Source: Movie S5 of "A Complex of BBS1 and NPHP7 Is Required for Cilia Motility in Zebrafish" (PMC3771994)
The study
The authors use antisense morpholinos to knock down bbs1 and nphp7.2, the zebrafish counterparts of genes linked to the human ciliopathies Bardet-Biedl syndrome and nephronophthisis, and examine embryo development, the embryonic kidney (pronephros) and cilia.

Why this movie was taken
It is one of a set filmed at different positions along the pronephric tubule in control and knockdown embryos. This one shows the middle part of the tubule in a live embryo at 55 hours post-fertilization, injected at the one-cell stage with zbbs1 morpholino (0.5 mM; p53 morpholino co-injected, as in controls). The Tg(βact:Arl13b-GFP) line labels cilia with GFP, shown here in greyscale. The embryo was treated with BDM to remove interfering signal from blood flow and mounted in agarose. Single-panel confocal recording at 30 frames per second, replayed in real time; 60 frames, about 2 s. No clock is printed. Scale bar 10 µm.

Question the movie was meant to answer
What do the cilia in the middle pronephric tubule look like, and how, if at all, do they move, in a zbbs1 knockdown embryo?

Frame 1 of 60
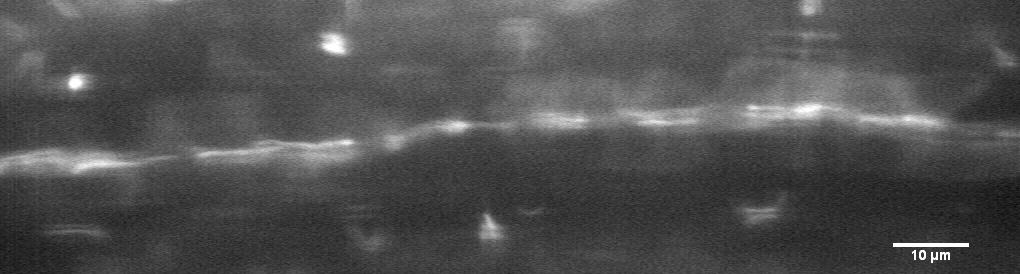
The middle pronephric tubule is an epithelial tube that drains filtrate from the glomerulus toward the cloaca. In wild-type zebrafish, this stretch mixes multiciliated cells, which carry tufts of motile cilia, with transporting cells that carry a single motile cilium. Dynein-driven beating of their 9+2 axonemes pushes fluid along the lumen, and when it fails, fluid commonly backs up and the tubule swells. Bbs1 belongs to the BBSome, a coat complex that moves membrane proteins in and out of cilia with the intraflagellar transport machinery. The knockdown therefore asks whether these cilia still form, align and beat when Bbs1 is reduced.

Here the tubule cells have clearly built cilia: Arl13b-GFP, which marks the ciliary membrane, fills a narrow, almost continuous file of overlapping strands lying along the lumen. Some strands run 10–20 µm, although overlap hides where single cilia begin and end. Brighter stretches probably mark tufts or stacked cilia, and thin stretches mark sparser coverage. The cilia stay confined to this slender file, giving no sign of a grossly dilated lumen, though the walls are unlabelled. Short labelled structures away from the file probably belong to neighbouring tissues. A single frame cannot show whether the cilia beat; the softly blurred, doubled strands could reflect motion or out-of-focus neighbours.

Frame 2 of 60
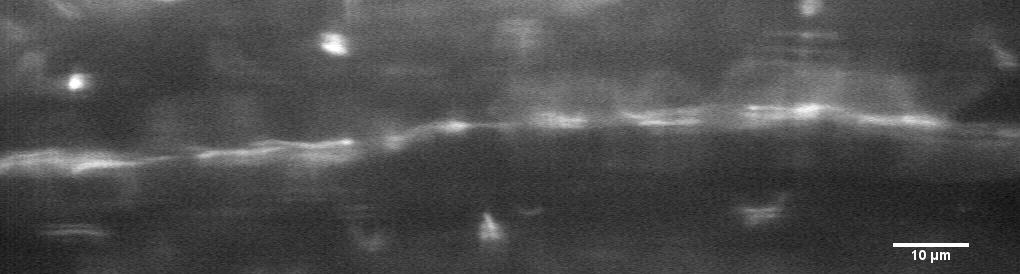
Most of the tubule's cilia keep the same arrangement across this 33 ms step, but not all. The bright strand that tapers into a thin tail stays put to within about 0.03 µm. Farther along the tubule, the near tip of a strand lying over its brighter partner shifts by about 0.3 µm, and the softest cilia, at the outer end of the tuft around the tapering strand, change outline. These shifts are local, so movement of the whole embryo does not explain them, but one step cannot show whether they are beats.

In wild-type zebrafish, pronephric cilia have been reported to beat at roughly 20 Hz, which would carry them through more than half a cycle in this time. The stillness of the tapering strand therefore hints at slow, weak or absent beating there, although a cilium may be caught at similar positions in successive cycles. Repeated side-to-side displacement of the same strand would be the evidence for beating.

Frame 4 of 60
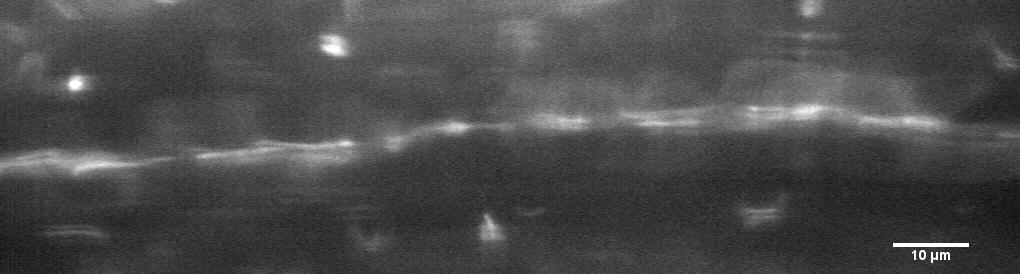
The tapering strand again shows no beat over these 67 ms. It keeps its blunt end, course and thin tail to within about 0.05 µm once a shift of about 0.1 µm, shared with labelled spots outside the tubule, is allowed for. The cilia of the next bundle along the lumen are less still: their lower strand starts with its middle bowed one way and ends bowed slightly the other, a change of about 0.2 µm.

The third time point weakens chance sampling as an explanation for the tapering strand. A cilium beating near 20 Hz would be caught at three different thirds of its cycle, so a large swing should have shown; only a beat close to 30 Hz, or a multiple of it, would look frozen. The bending in the neighbouring bundle could be a small or undersampled beat. Whether reduced Bbs1 accounts for the stillness cannot be judged from this embryo alone.

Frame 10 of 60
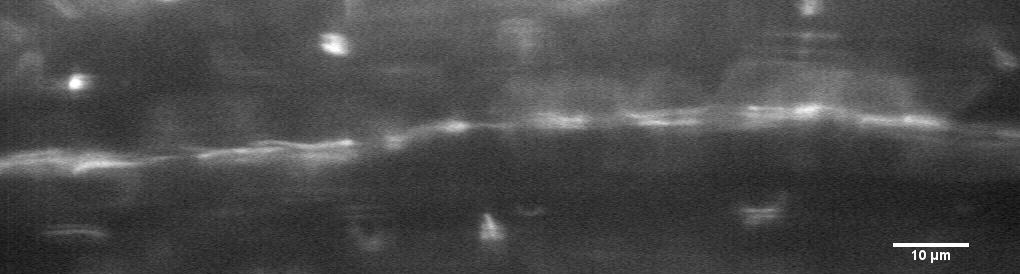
Tubule cilia now divide into still and moving ones over 200 ms, long enough for about four beats at 20 Hz. The tapering strand keeps its blunt end, curve and tail in every frame, within 0.1 µm, with no alternation and no travelling bend. That argues against a large beat there; one locked to the 30 Hz frame rate is unlikely, since a 1 Hz mismatch would have drifted a fifth of a cycle.

The next bundle's lower strand behaves differently: its middle bows one way and then the other on successive frames, by about 0.2–0.3 µm. The tip of the strand farther along also keeps shifting by about 0.25 µm, and the softest cilia at the outer end of the tuft switch outline. Reversals this quick, in places where still cilia lie only micrometres away, fit fast, small-amplitude bending, probably driven by axonemal dynein. At 30 frames per second the true frequency cannot be read. The file stays narrow, although fluid flow itself is not measured here.

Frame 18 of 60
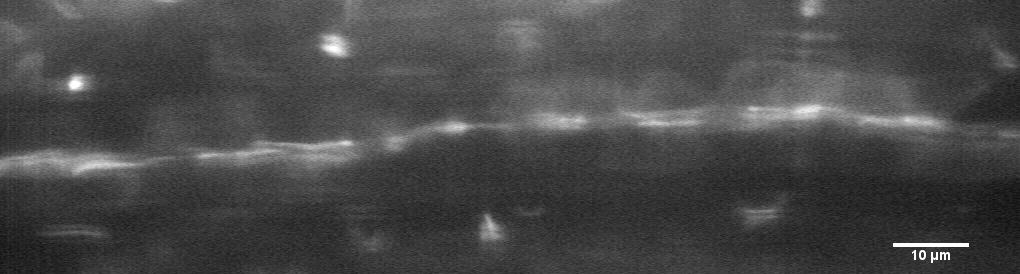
One strand of the next bundle now makes a clear, reversible bend. The upper strand's end, separate until 0.4 s, drops about 0.4–0.5 µm within one frame, meets the lower strand at 0.43–0.50 s and has lifted away again by 0.53 s. The lower strand keeps changing its shallow wave from frame to frame. The tapering strand beside them stays still, so by 0.57 s the same stretch of tubule holds both quiet and moving cilia.

BDM matters here. It mainly inhibits muscle myosin, so it is not expected to block axonemal dynein directly. The labelled spots outside the tubule and the whole file have now made two small shared shifts, 0.4 s apart, close to the pace of an embryonic heartbeat, so the heart may still be contracting weakly. Such tugging would move neighbouring strands together, whereas this bend closes the gap between two of them, which points to movement of the cilium itself. Whether its small size reflects reduced Bbs1 still requires the BDM-treated control.

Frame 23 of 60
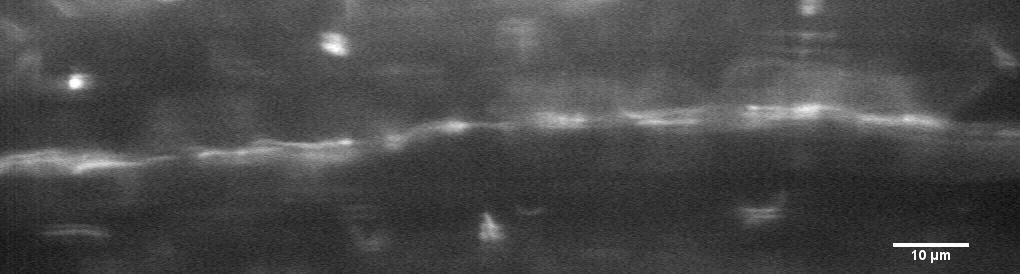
The tubule keeps its mixed behaviour for another 167 ms. In the next bundle, the lower strand changes its shallow curve from frame to frame by about 0.15–0.3 µm along its length, while the upper strand stays apart from it. The tip of the strand farther along the tubule shifts by about 0.2 µm, and the outermost soft cilia change outline again. The tapering strand keeps its blunt end and tail, moving only with the slight shift shared by the whole tissue.

The cilia are thus long and rich in Arl13b-GFP, yet many show no beat and the rest bend only slightly, which separates building a cilium from moving it well. In Paramecium, depleting most BBS proteins altered ciliary motility through channels lost from the ciliary membrane, often with cilia of near-normal length [PMC3556005]. If reduced Bbs1 weakens beating here, it could act in a similar way, or through axonemal organization. Arl13b-GFP shows only the membrane, so it cannot reveal whether dynein arms or the central pair are intact.

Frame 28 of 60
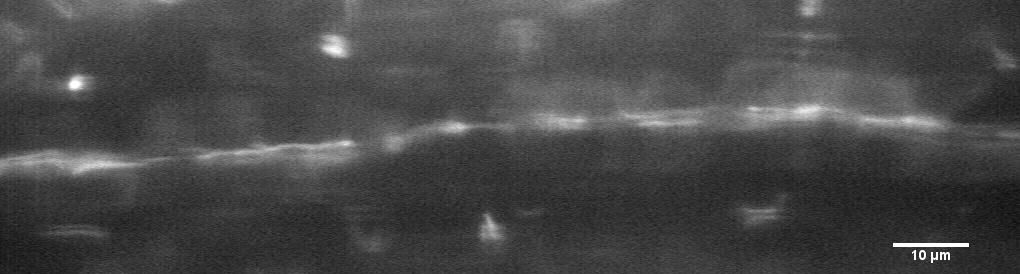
The upper strand of the next bundle bends down again. Its end stays separate until just before 0.9 s, then drops about 0.5 µm in a single frame, so that at 0.9 s the two strands form one nearly straight line. Just before this, the lower strand shows a changing step and wave, then straightens. The tapering strand stays put.

The tissue, file and outside spots also complete another small shared shift here, by about 0.1 µm. It would not by itself change the spacing between strands, and the drop is several times larger. These cilia therefore probably still have dynein-driven bending, although tugging by crowded neighbours remains possible. Together with the fast flicker of the lower strand and the strand tip farther along, this makes uneven, restricted motility more likely than uniform paralysis. The frequency cannot be read safely at 30 frames per second.

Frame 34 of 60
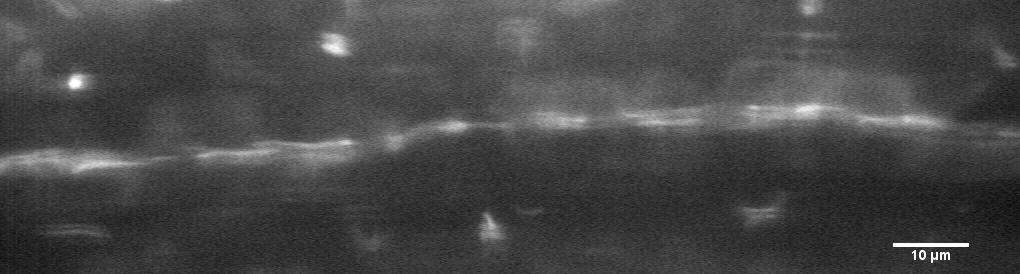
The bent upper strand lifts away again. It springs partly back within one frame, hovers close to the lower strand to about 0.97 s, and lies fully apart by 1.1 s, while the lower strand keeps changing its shallow curve. The excursion is about half a micrometre, small for cilia lying in 10–20 µm strands. Farther along the tubule, the two parallel strands keep their spacing of about 1.2 µm, but the tip of one continues its quick shifting of roughly 0.25 µm.

A steady drift out of focus cannot explain a bend that reverses, and a focus wobble should also have altered the tapering strand, which keeps its shape. If the bending is active, those axonemes retain some dynein activity, favouring patchy, low-amplitude motility. Passive tugging by moving neighbours remains possible. Because 30 frames per second can alias a fast beat, the slow-looking return does not give its frequency.

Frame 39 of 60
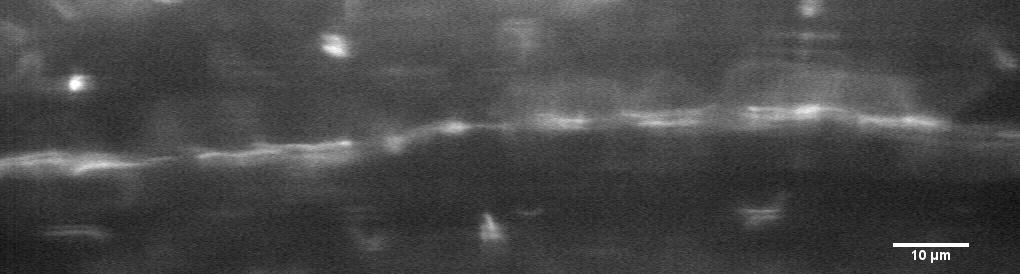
The upper strand bends down once more and this time stays down. Lying apart at 1.1 s, it drops about 0.4–0.5 µm over two frames to reach the lower strand at about 1.17 s, and remains against it to 1.27 s. The lower strand goes on changing its curve beneath it. The tapering strand keeps its blunt end and curve, and the parallel strands farther along keep their spacing.

This is the third such bend. The bends began about 0.47 and then 0.27 s apart, and they last different times, so they do not keep a steady rhythm. The tissue as a whole does: it shifts by up to about 0.2 µm roughly every 0.38 s, or 2.6 Hz, a pace within the reported heart rate at this age, about 137 beats per minute at 48 hours rising to 171 at 72 hours [PMC13262856]. Residual heartbeat, if BDM block is incomplete, is the likely source of that shared shift. The bends follow it only loosely, so local bending of the cilia remains the better reading, held cautiously.

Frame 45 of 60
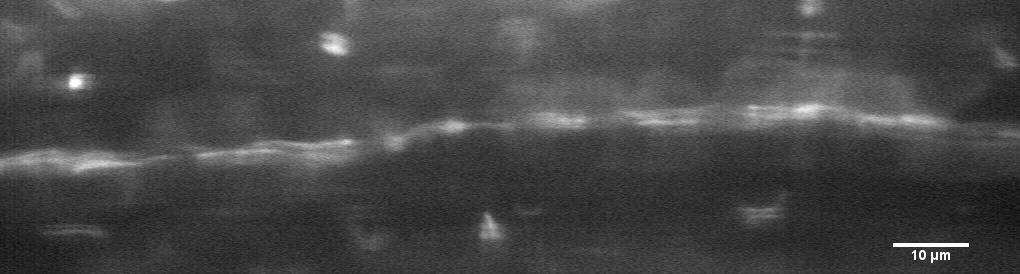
The upper strand lifts off its neighbour again. It stays against the lower strand to about 1.33 s, then its end rises by 1.37 s and is mostly apart to 1.47 s, although the stretch nearer the lower strand dips briefly. The lower strand continues its small frame-to-frame changes. The tapering strand and the spacing of the parallel strands farther along are unchanged, but the tip of one of those strands still shifts quickly, by up to 0.3 µm.

This down-and-up sequence keeps its uneven timing, unlike the shared tissue shift, which returns on schedule near 1.3 s. A beating heart could nudge the tissue at that regular pace, but a shared shift would not easily separate two neighbouring strands. Weak axonemal bending, irregular or aliased from a faster beat, therefore remains my preferred reading.

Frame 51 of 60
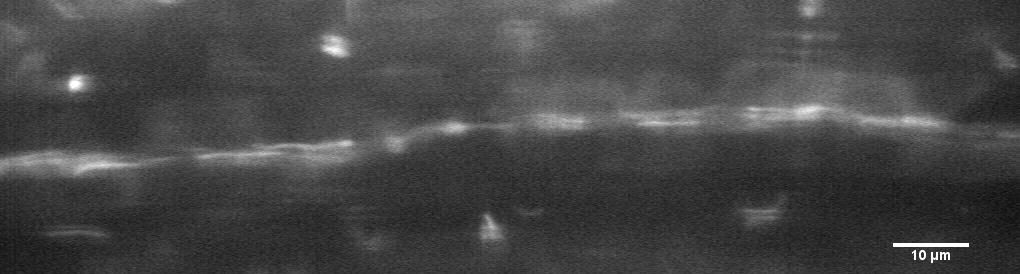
The upper strand bends twice in this short interval. Its end drops about 0.4 µm at 1.50–1.57 s, lifts away by 1.60–1.63 s, and drops again at 1.67 s. The two bends begin only about 0.17 s apart, faster than any earlier pair, while the lower strand flexes slightly on most frames. The tapering strand makes no stroke, and the parallel strands farther along keep their spacing.

Labelled structures outside the tubule and the whole file shift together by about 0.2 µm over the same period, as they have at each earlier cycle. One such cycle cannot produce two drops and a lift in a single strand, so residual heartbeat explains the shared shift better than it explains the bends. The bends remain small and irregular, probably reflecting weak or interrupted dynein activity. Tugging by hidden neighbours is not excluded, and sampling at this rate may miss part of each movement.

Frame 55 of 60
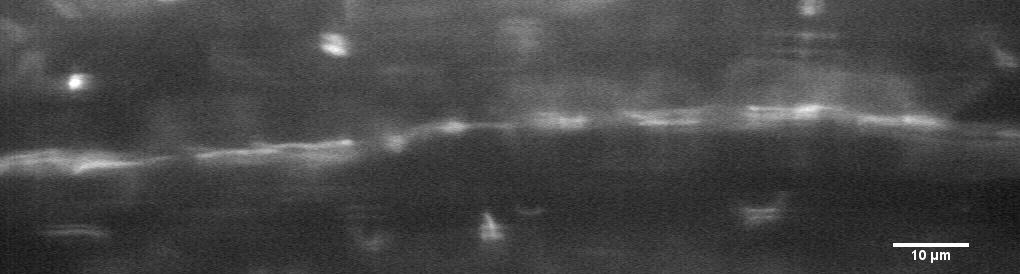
The upper strand stays bent down against its neighbour for nearly all of these 133 ms, to about 1.80 s, lifting only partly and briefly near 1.77 s. The two strands therefore look nearly straight and close together, while the lower strand still flexes by 0.1–0.2 µm. Farther along the tubule, the parallel strands hold their spacing, but the tip of one continues its quick shifting of up to 0.3 µm.

This longer hold, after a much shorter bend, makes a regular slow rhythm less convincing, whether from slow beating or from heartbeat. A cilium that bends, pauses and bends again would fit irregular dynein activity, though an undersampled beat could give a similar sequence.

The tapering strand keeps its blunt end and curve throughout. Most of the soft cilia arching next to it keep a steady outline; very fast, small beating there remains untested.

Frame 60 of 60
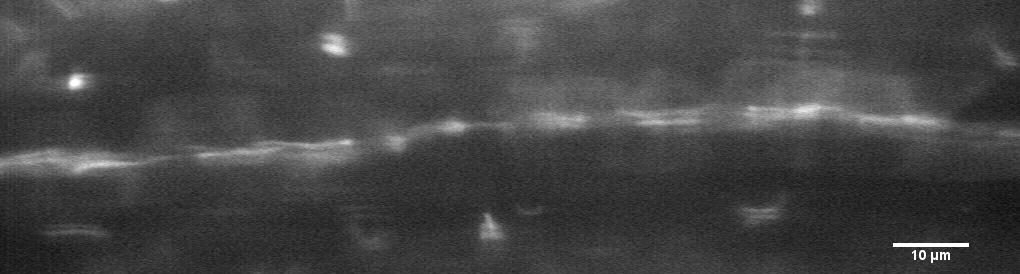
The two strands of the next bundle part, and the lower one bends most sharply. At 1.83–1.87 s it takes on a flat stretch and a step upward, then straightens within a single frame by 1.90 s, a swing of nearly 0.4 µm at its middle. The upper strand lifts away over the same frames, and its end stays mostly apart to 1.97 s. The tapering strand keeps its course, and the tissue moves by no more than about 0.1 µm, so a local cause fits best, probably weak bending driven by residual dynein activity. Passive tugging by neighbouring cilia remains possible.

Over the 2 s, motion is confined to about one-sixth of the file's length: this bundle, the tip of one strand farther along the tubule, and the soft cilia at the outer end of the tapering strand's tuft. Two of these sites keep a pace, appearing near 7 Hz at the strand tip and near 10 Hz in the soft cilia. Sampling at 30 frames per second means these could be about 23 and 20 Hz. The other cilia lie long, aligned and still.

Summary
The middle pronephric tubule normally moves filtrate with motile cilia, whose axonemal dyneins bend the microtubule doublets. The BBSome, which includes Bbs1, helps control ciliary membrane proteins. In this zbbs1-morpholino embryo, Arl13b-GFP shows that the tubule cells have built cilia, which lie in overlapping strands, some 10–20 µm long, in a narrow file spanning more than 100 µm.

Most cilia stay still throughout; the bright tapering strand never moves more than about 0.1 µm against the tissue. Movement is confined to three sites, about one-sixth of the file's length. In the bundle beside the tapering strand, the lower strand flexes by 0.1–0.4 µm on most frames, and the upper strand's end drops about half a micrometre onto it at about 0.43, 0.90, 1.17, 1.50 and 1.67 s, for 0.1 to 0.2 s each time. Farther along, one strand tip shifts by about 0.25 µm near an apparent 7 Hz, and soft cilia at the outer end of the tapering strand's tuft flicker near an apparent 10 Hz. The whole tissue also rocks by about 0.2 µm at 2.6 Hz, probably residual heartbeat despite BDM. The bends follow it only loosely, so it does not explain them.

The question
Cilia are clearly present, long and aligned, with no sign of gross dilation around this stretch (all frames). Most do not visibly beat, and a minority bend quickly but slightly (compare frames 5 to 8, 13 to 17, 27 to 28, 41 to 42 and 57 to 58). This is greatly restricted, patchy motility, not complete paralysis. True frequencies stay uncertain: at 30 frames per second, an apparent 10 Hz could be 20 Hz, and an apparent 7 Hz could be about 23 Hz.

The matching control-morpholino film of the middle tubule, made at the same frame rate, shows large, changing bends and fast fluctuation along about 95% of the file, against about 16% here. A lower-dose zbbs1 embryo without cysts also moves along about 94%, while the anterior tubule at this same high dose moves along about a quarter. BDM and sampling alone are therefore poor explanations for the stillness. The comparison supports a dose-related effect of zbbs1 knockdown, but single embryos cannot show whether Bbs1 acts directly on beating. The companion films at this dose came from embryos with cysts, so tubule damage could contribute.

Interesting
1. Moving and still cilia lie within micrometres of each other. Morpholino dose, cell type (multiciliated or single-ciliated) or crowding could vary locally. Confidence is high for the difference and low for the cause. Mosaic bbs1 mutants with a cell-type marker, filmed at 200 frames per second or more, would test this.

2. Some residual movement keeps a pace compatible with a normal beat near 20 Hz, yet spans only a fraction of a micrometre. Reduced Bbs1 might limit the size or shape of the beat more than its frequency; in Paramecium, BBS depletion changes motility through lost ciliary membrane channels [PMC3556005]. Confidence is low because of aliasing. High-speed imaging of the same sites would give frequency and amplitude separately.

3. The ciliary file stays slender despite little beating. Earlier flow may have been adequate, a cyst may lie elsewhere, or BDM may have reduced filtration. Confidence is moderate that the file is narrow, but low for lumen size because the walls are unlabelled. Dye clearance before BDM, with a membrane marker for the lumen, would test it.

